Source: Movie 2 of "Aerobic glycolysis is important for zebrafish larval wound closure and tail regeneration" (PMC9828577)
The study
The authors cut the fin fold or tail of zebrafish embryos, usually 2 days post fertilisation, follow lactate with a genetic sensor, and test what chemical inhibitors of metabolism do to wound closure and regrowth.

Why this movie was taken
It films a tail after distal fin fold amputation, a cut just distal to the tip of the notochord, in 200 mM sodium oxamate, a competitive inhibitor of lactate dehydrogenase, the enzyme that converts pyruvate to lactate. Movie 1 is the untreated counterpart. Single panel, transmitted light, no fluorescent marker; black patches are pigment. The cut edge faces right. The caption gives 360 stills, one every 2 s over 12 min, rendered as a 9 s movie; this file has 270 frames, so about 2.7 s per frame. The delay between cut and first frame and the scale are not given.

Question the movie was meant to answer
How do the shape and width of the cut fin edge behave over the first minutes in oxamate?

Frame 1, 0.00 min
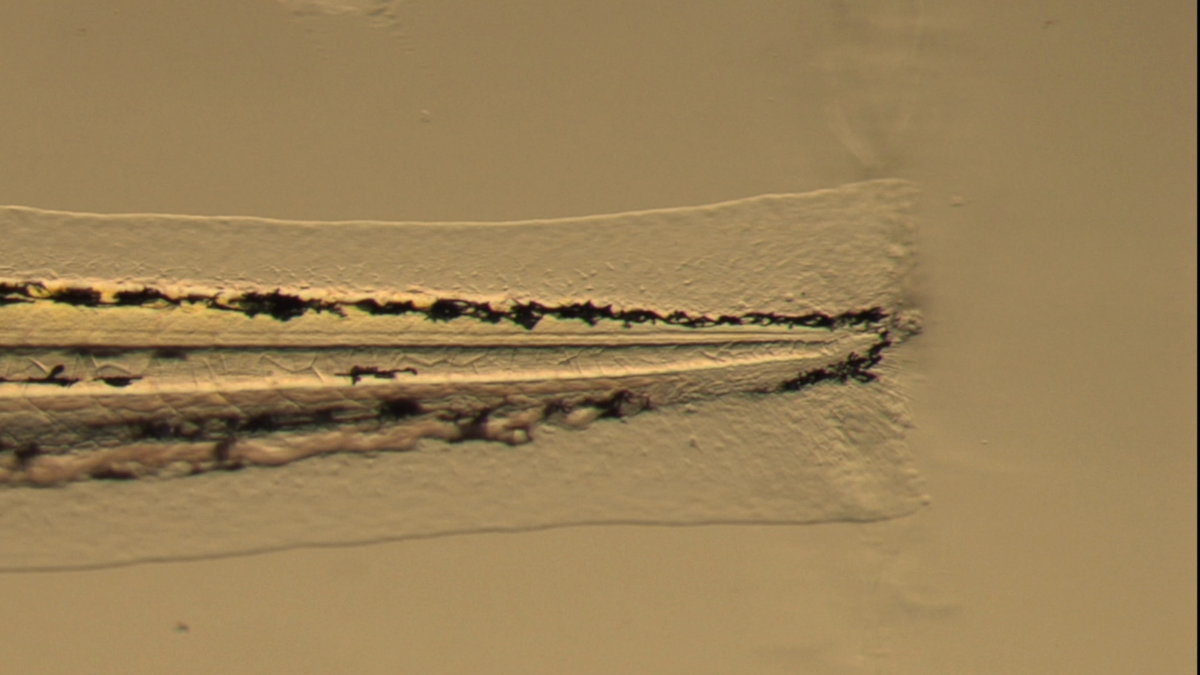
The tail of this zebrafish embryo carries a thin fin fold, two epidermal sheets around a little matrix, mesenchyme and stiffening collagenous actinotrichia. It surrounds a core of notochord, chevron-shaped muscle blocks and the caudal vessels, with melanophores along the stripes. In untreated larvae, other work shows that superficial epidermis contracts as a purse string while basal cells crawl toward the wound (PMC7721437); in cut 2-day fin folds an actomyosin cable is complete about 8 min after amputation (PMC3527495). Part of the trigger is osmotic, because dilute fresh water meets saltier tissue fluid of roughly 270 to 300 mOsm. Lactate dehydrogenase regenerates the NAD+ that keeps glycolysis running, so oxamate asks whether this fast response needs lactate production. At 200 mM, however, sodium oxamate adds roughly 400 mOsm, more than tissue fluid, so it could also abolish or reverse that osmotic cue.

The wound is still open and uncontracted: the cut runs nearly straight across the fold, which flares again toward the cut from a narrower waist farther back, with sharp dorsal and ventral corners. The notochord tapers to an apparently intact tip, with a small clump of rough tissue beyond it, probably damaged cells. The margin still lies close to what looks like the blade's score in the substrate, suggesting a recent cut. Oblique ridges near the margin may be actinotrichia or strained epidermis; one still cannot tell.

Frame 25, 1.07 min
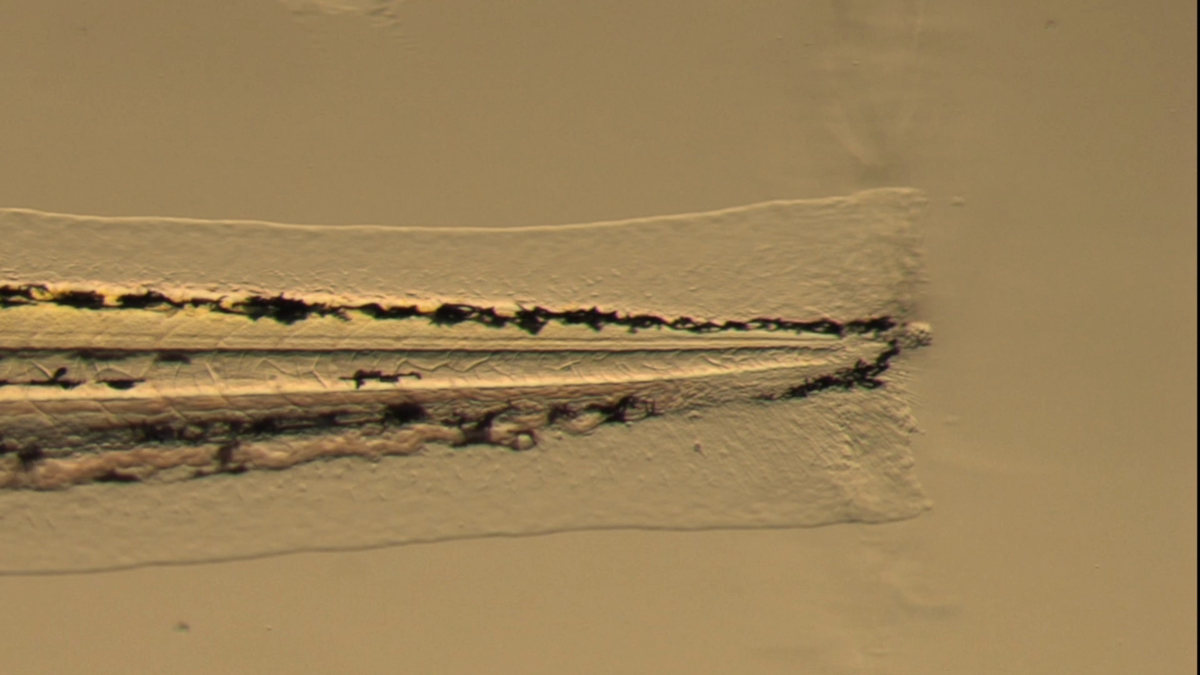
The wound margin has barely responded in this first minute: it shows neither a purse-string pinch nor a visible epidermal advance. The cut still spans the fold almost straight, its dorsal and ventral corners remain flared, and the margin near the midline has not pulled in toward the notochord. The corners may be a few percent closer together, but so slight a change could equally come from a small tilt or settling of the tail.

The whole tail slides slightly distally and ventrally past the fixed score, carrying the melanophores, vessels and notochord with the margin, so this is drift and not closure. The rough clump beyond the notochord stands out a little more clearly, though focus could explain that.

A minute of little movement fits blocked contraction if lactate production is needed, but also a lost osmotic cue in hypertonic oxamate, or simply a response that has not yet started. The movie cannot yet separate these.

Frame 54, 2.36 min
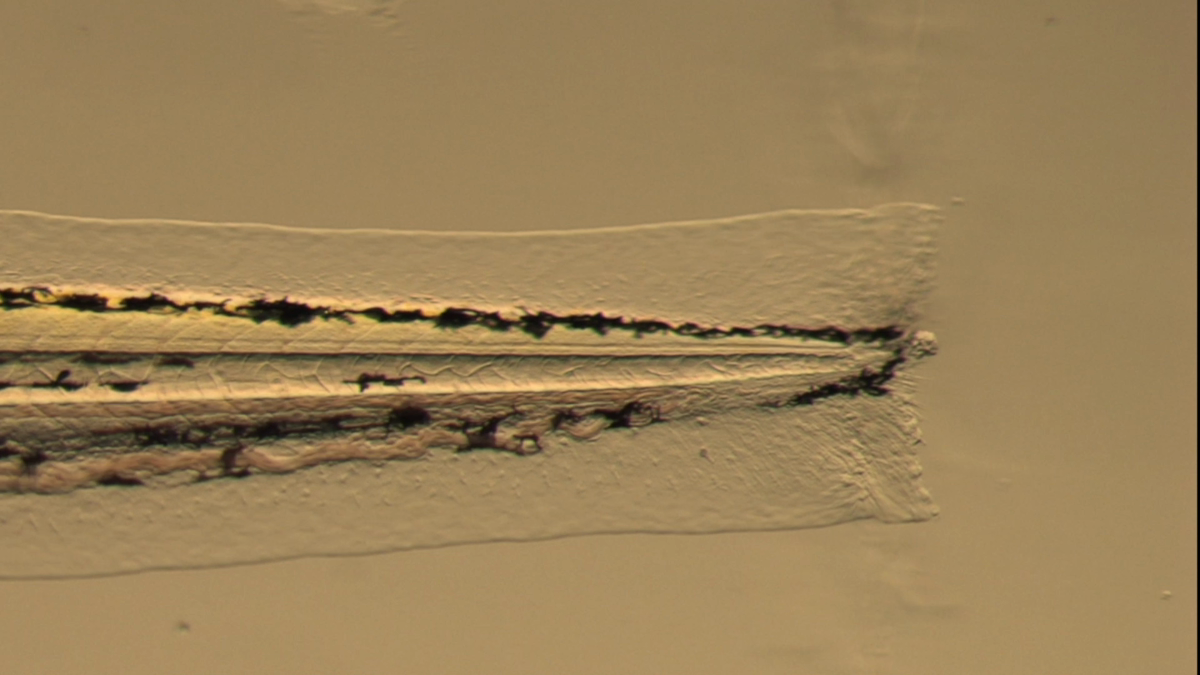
The cut fin fold is starting to narrow, but mainly a little way in from the wound and without closing. The dorsal and ventral corners come roughly 3% closer, mostly on the dorsal side. At the level of the notochord tip, just behind them, the fold narrows by about 5%, and small steps now notch both fin margins there; farther toward the trunk it does not narrow. That local difference makes a real tissue change likelier than the whole-tail tilt or settling I suggested earlier, though a small twist at the tip remains possible. The corners stay sharp and flared. The dorsal corner also moves distally clearly faster than the melanophores at the notochord tip, so the dorsal edge is extending and not drawing in, while the ventral corner mostly shares the tail's drift.

The oblique ridges sharpen in the ventral fold, fanning out from the notch behind its corner. They are probably actinotrichia or epidermis buckling as the sheet shortens. Weak actomyosin pull could do this, but so could water loss into hypertonic oxamate. Either way, there is no visible purse-string closure.

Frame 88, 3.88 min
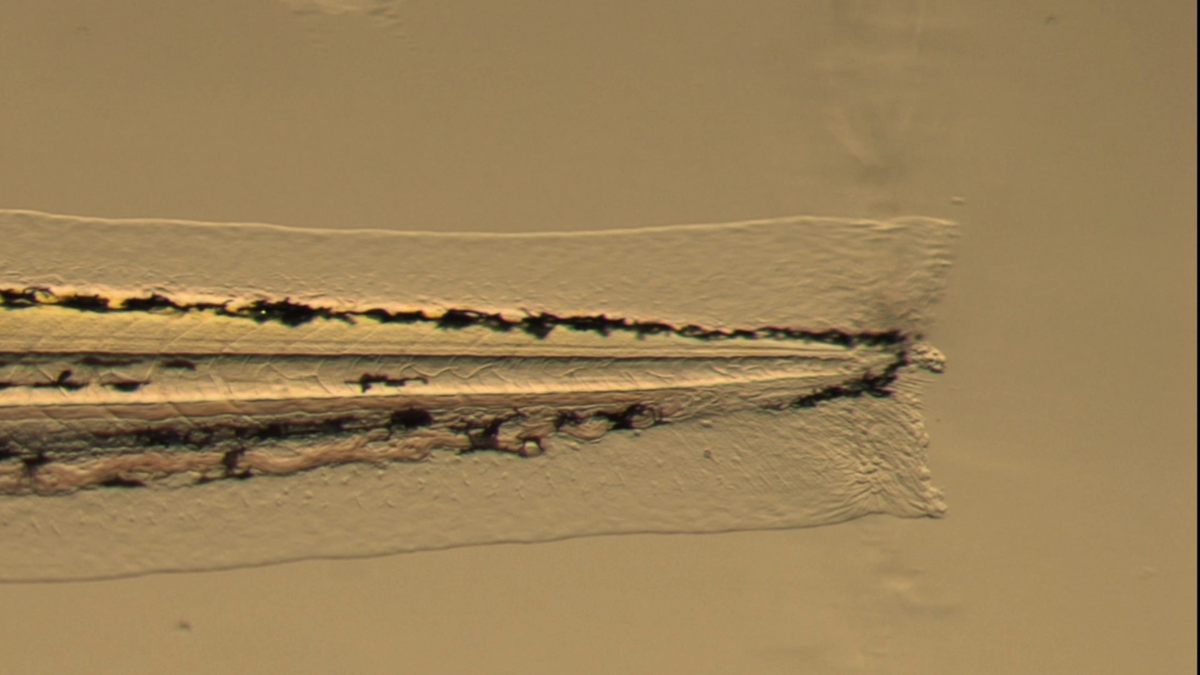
The cut fin fold keeps deforming slowly and steadily, narrowing at the wound while lengthening distally. The dorsal and ventral corners come about 5 to 6% closer, the dorsal one contributing more, while the fold just behind them, level with the notochord tip, narrows by about 9%. The contraction therefore still runs ahead a little inside the edge, which leaves the corners flared; farther toward the trunk the fold does not narrow. The dorsal corner moves clearly distally, and the ventral corner and the clump less so, while the melanophores at the notochord tip barely advance. The wound edge is therefore moving away from the notochord, opposite to a drawn-in margin.

Ventral ridges deepen and converge on the notch behind the corner, short striations appear along the dorsal margin, and the ventral margin stays beaded, perhaps by rounding or damaged cells. Tension across the fold could narrow and buckle the sheet this way; uniform shrinkage by water loss explains the distal extension less well. Uncurling of the edge, epidermal spreading or a twist of the dorsal fold could also contribute. No purse-string closure is visible, and oxamate's metabolic and osmotic effects remain inseparable.

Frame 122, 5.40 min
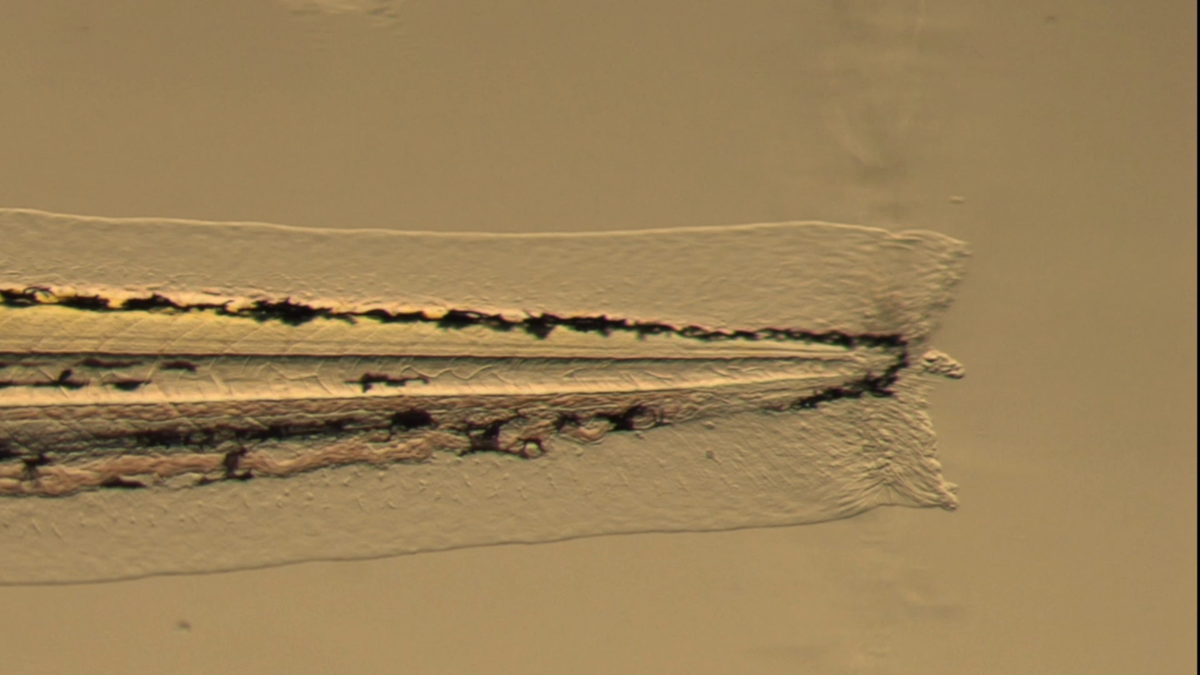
The cut fin fold is now narrowing faster at its edge: the dorsal and ventral corners come about 10% closer, clearly more than in the previous step. The dorsal corner still travels most, but the ventral one clearly moves inward too. The fold just behind the corners narrows by only about 5%, so the strongest shortening is passing from the notches to the wound edge itself; farther toward the trunk nothing narrows. Both corners also advance distally past the almost stationary melanophores at the notochord tip, so the margin becomes more concave, with its corners ahead of the midline.

The clump beyond the notochord lengthens and shifts distally, as if squeezed out by the converging sheets, though it may simply be loosening. Gathered ridges and the deepening notches in both fin margins suggest shortening across the fold, probably by actomyosin. This weakens my idea of fully blocked contraction: oxamate may slow or distort it. Water loss remains possible, since hypertonic oxamate could enter at the wound and shrink tissue locally. Narrowing is not closure; no sealed margin is visible.

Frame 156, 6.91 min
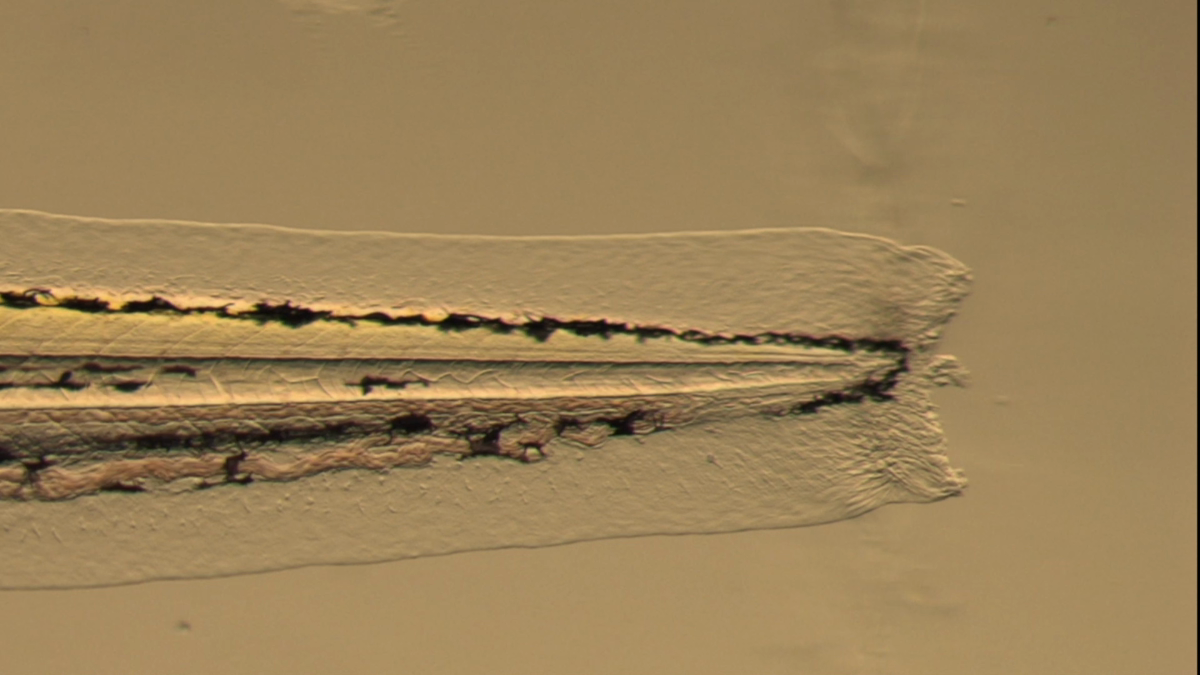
The cut end of the fin fold is contracting across its width faster than before: the dorsal and ventral corners come about 15% closer in a minute and a half, and both now contribute equally. The tissue at the notches behind the corners narrows by only about 4%, so shortening is now strongest at the wound margin, and farther toward the trunk the fold does not narrow. The dorsal corner rounds into a lobe and ridges crowd together in both halves, as expected if epidermis is being gathered along the edge.

This pattern favours actomyosin tension along the edge. A slow start fits: in cut fin folds without inhibitor, myosin and actin gather before the main contraction and the cable is complete about 8 min after amputation (PMC3527495). Simple water loss should be fastest early and then slow, although local entry of oxamate at the wound could still contribute. Contraction evidently does not fully fail in the presumed oxamate bath.

The dorsal corner barely advances distally now and the ventral one only a little, so the earlier extension is ending. The margin remains concave and open around the fainter clump, which may be loosening or out of focus.

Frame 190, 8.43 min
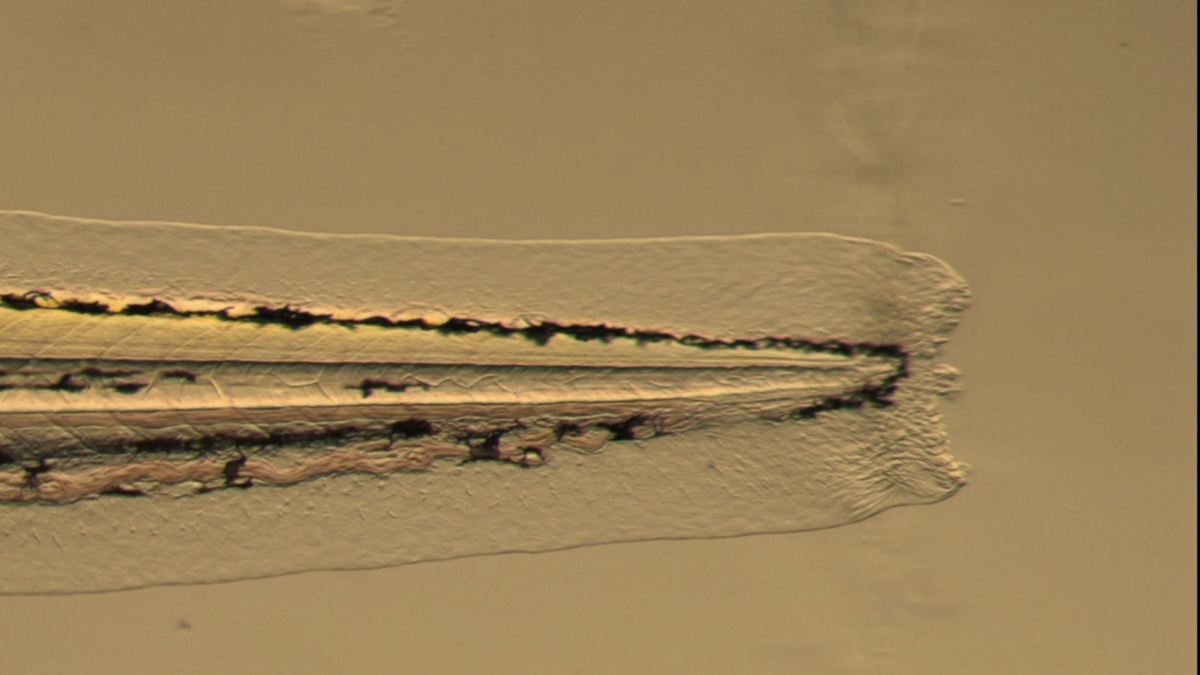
The cut fin fold keeps contracting across its width but is slowing: the dorsal and ventral corners come roughly 10% closer, about two thirds of the previous step. A slight ventral drift of the tail exaggerates the dorsal corner's movement and hides the ventral one's, so the ventral corner probably contributes at least as much. The fold behind the corners has stopped narrowing altogether, so only the wound edge itself is still shortening. Neither corner advances distally now.

The dorsal corner curls further toward the midline as a rounded lobe, its notch smoothing into a shoulder, while the ventral corner stays pointed over tightly crowded ridges. Probably the gathered epidermis and stiff actinotrichia now resist more shortening, or actomyosin pull is weakening. Slow, then fast, then slow still suits active tension, though delayed oxamate entry and water loss could produce the same curve.

The clump beyond the notochord looks smaller and closer to the margin, perhaps drawn in, shed or out of focus. The margin remains concave and beaded, without visible closure.

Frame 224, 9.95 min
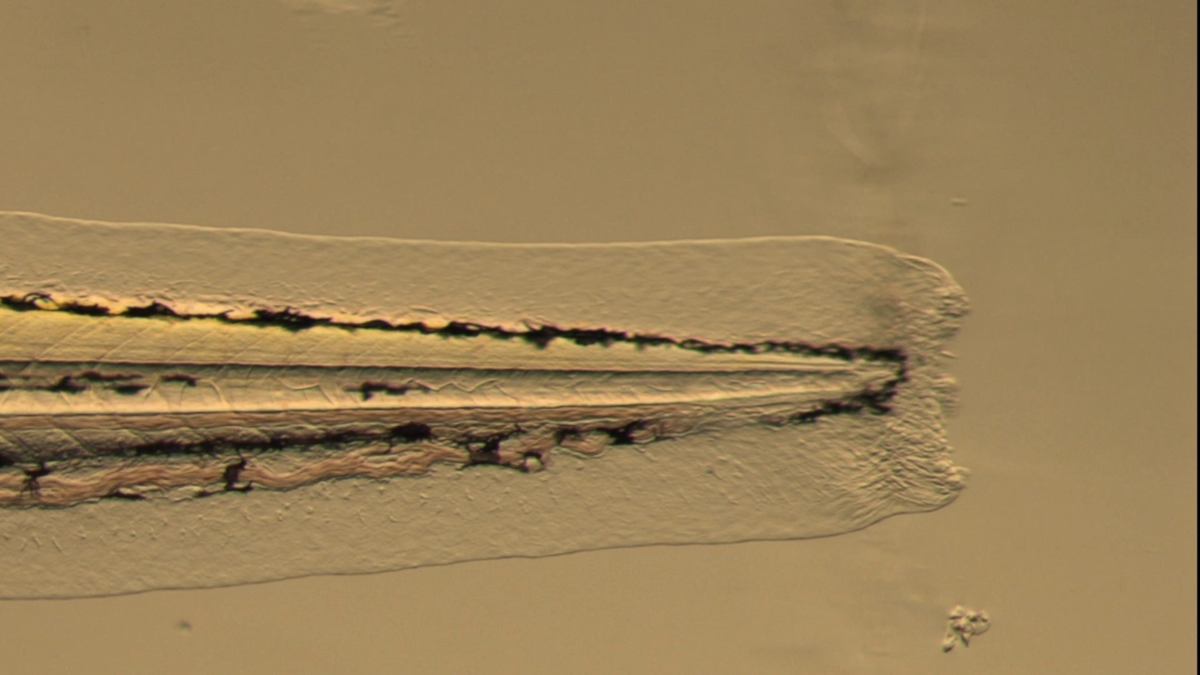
The contraction across the cut fin fold is close to a plateau. The dorsal and ventral corners come only slightly closer, perhaps 2 to 6%. Much of the dorsal lobe's apparent movement is the whole tail's slight ventral drift; relative to the notochord both corners move in only a little, and the lobe's outline rolls further toward the midline. The fold just behind the corners, which had been narrowing, now widens again by about 2%, as if it relaxes slightly or turns a little toward the viewer, so what remains is reshaping of the edge itself. The ventral corner, pointed until now, turns blunt over its crowded ridges. The corners no longer advance distally, and the notch between them fills, with the clump beyond the notochord almost flush with the margin.

Probably the gathered epidermis and actinotrichia now balance the remaining edge tension, while epidermal rounding or curling smooths the corners. An osmotic shrinkage approaching equilibrium would also level off, so the plateau does not identify the force. The loose cell cluster drifts in from outside the field, so it is not evidence that the wound shed the clump. No sealed margin is visible.

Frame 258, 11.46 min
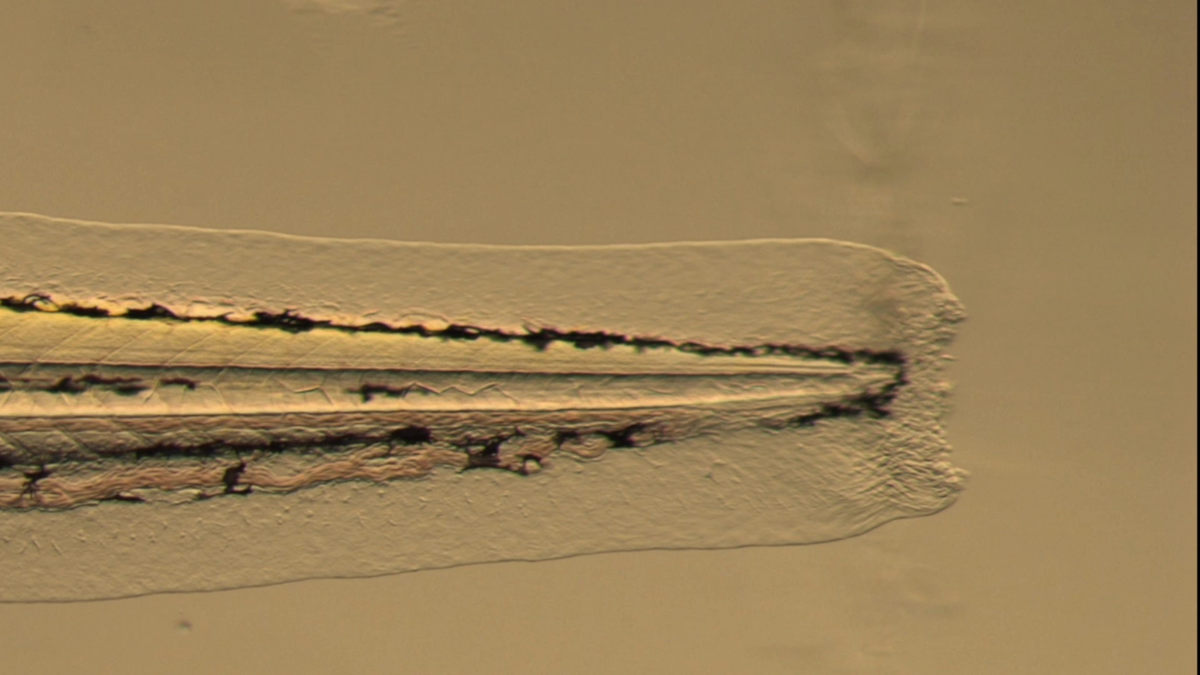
The cut fin fold has nearly settled into its contracted shape. The dorsal and ventral corners come only about 3 to 4% closer, mostly as the dorsal lobe rounds a little further inward; the tail's slight ventral drift exaggerates that movement. The ventral ridges stay crowded, the margin neither advances nor clearly retracts toward the notochord, and the fold behind the corners and nearer the trunk does not narrow.

The cut edge is now about 40 to 50% narrower than at the start, depending on whether one follows tissue at the corners or their outermost tips. Nearer the trunk the fold has slowly become about 6% wider, mostly on the ventral side; landmarks inside the tail spread too, so the tail has probably rolled slightly. The fold as a whole has therefore not shrunk, which argues against general water loss. Such local shortening is still best explained by actomyosin tension, now probably balanced by compressed epidermis and stiff actinotrichia. If oxamate is acting, contraction may run on existing ATP or mitochondrial supply, or lactate dehydrogenase may be incompletely blocked; osmotic shrinkage at the wound could also contribute. The movie alone cannot say whether oxamate slowed or altered the response, which needs the untreated counterpart. The beaded edge shows no visible seal.

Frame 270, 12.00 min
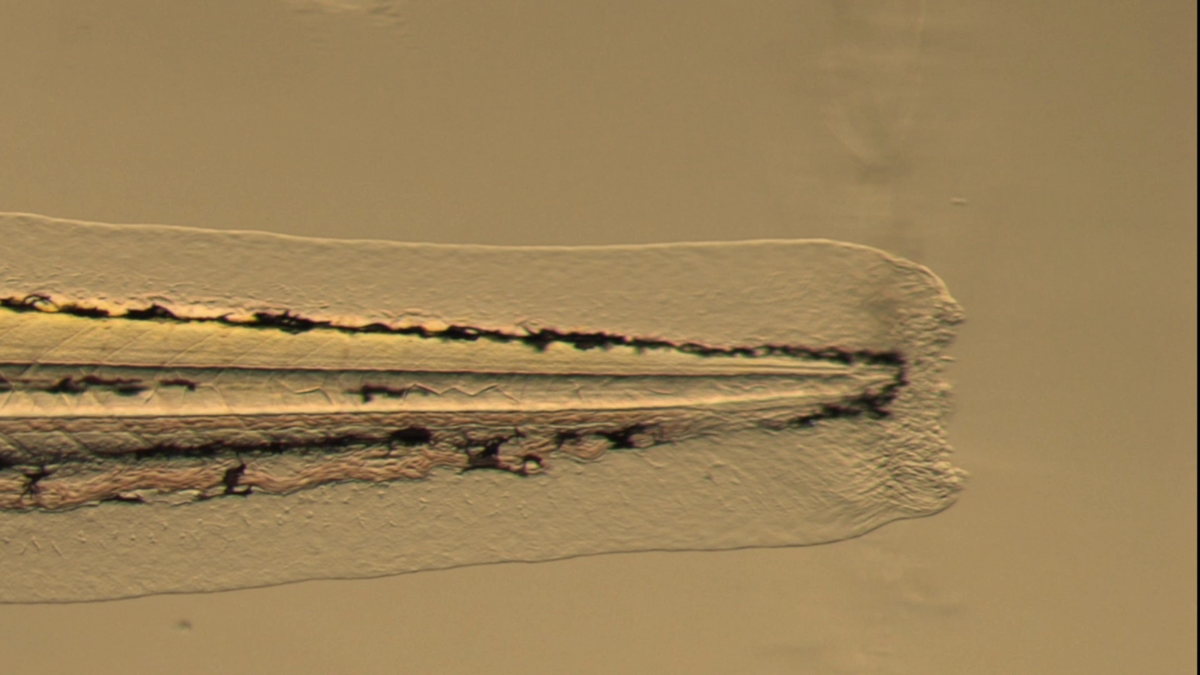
The cut fin fold holds its contracted shape, with no measurable change in this last half minute. The dorsal lobe and the blunt ventral corner keep their separation to within about 1%, the ridges stay crowded, and the margin keeps its distance from the melanophores at the notochord tip. The whole tail settles very slightly ventrally. At the preceding rate I would expect only about 1% more narrowing, so contraction may have stopped or may be continuing too slowly to see.

The held shape shows no recoil, so the edge is probably still under tension balanced by compressed epidermis and actinotrichia, although tissue that had lost water or set in a folded shape would also stay put. Over the movie, then, the wound edge narrowed strongly after a slow start, without drawing in toward the notochord or visibly sealing. Whether oxamate altered the speed or shape of that response needs comparison with the untreated tail.

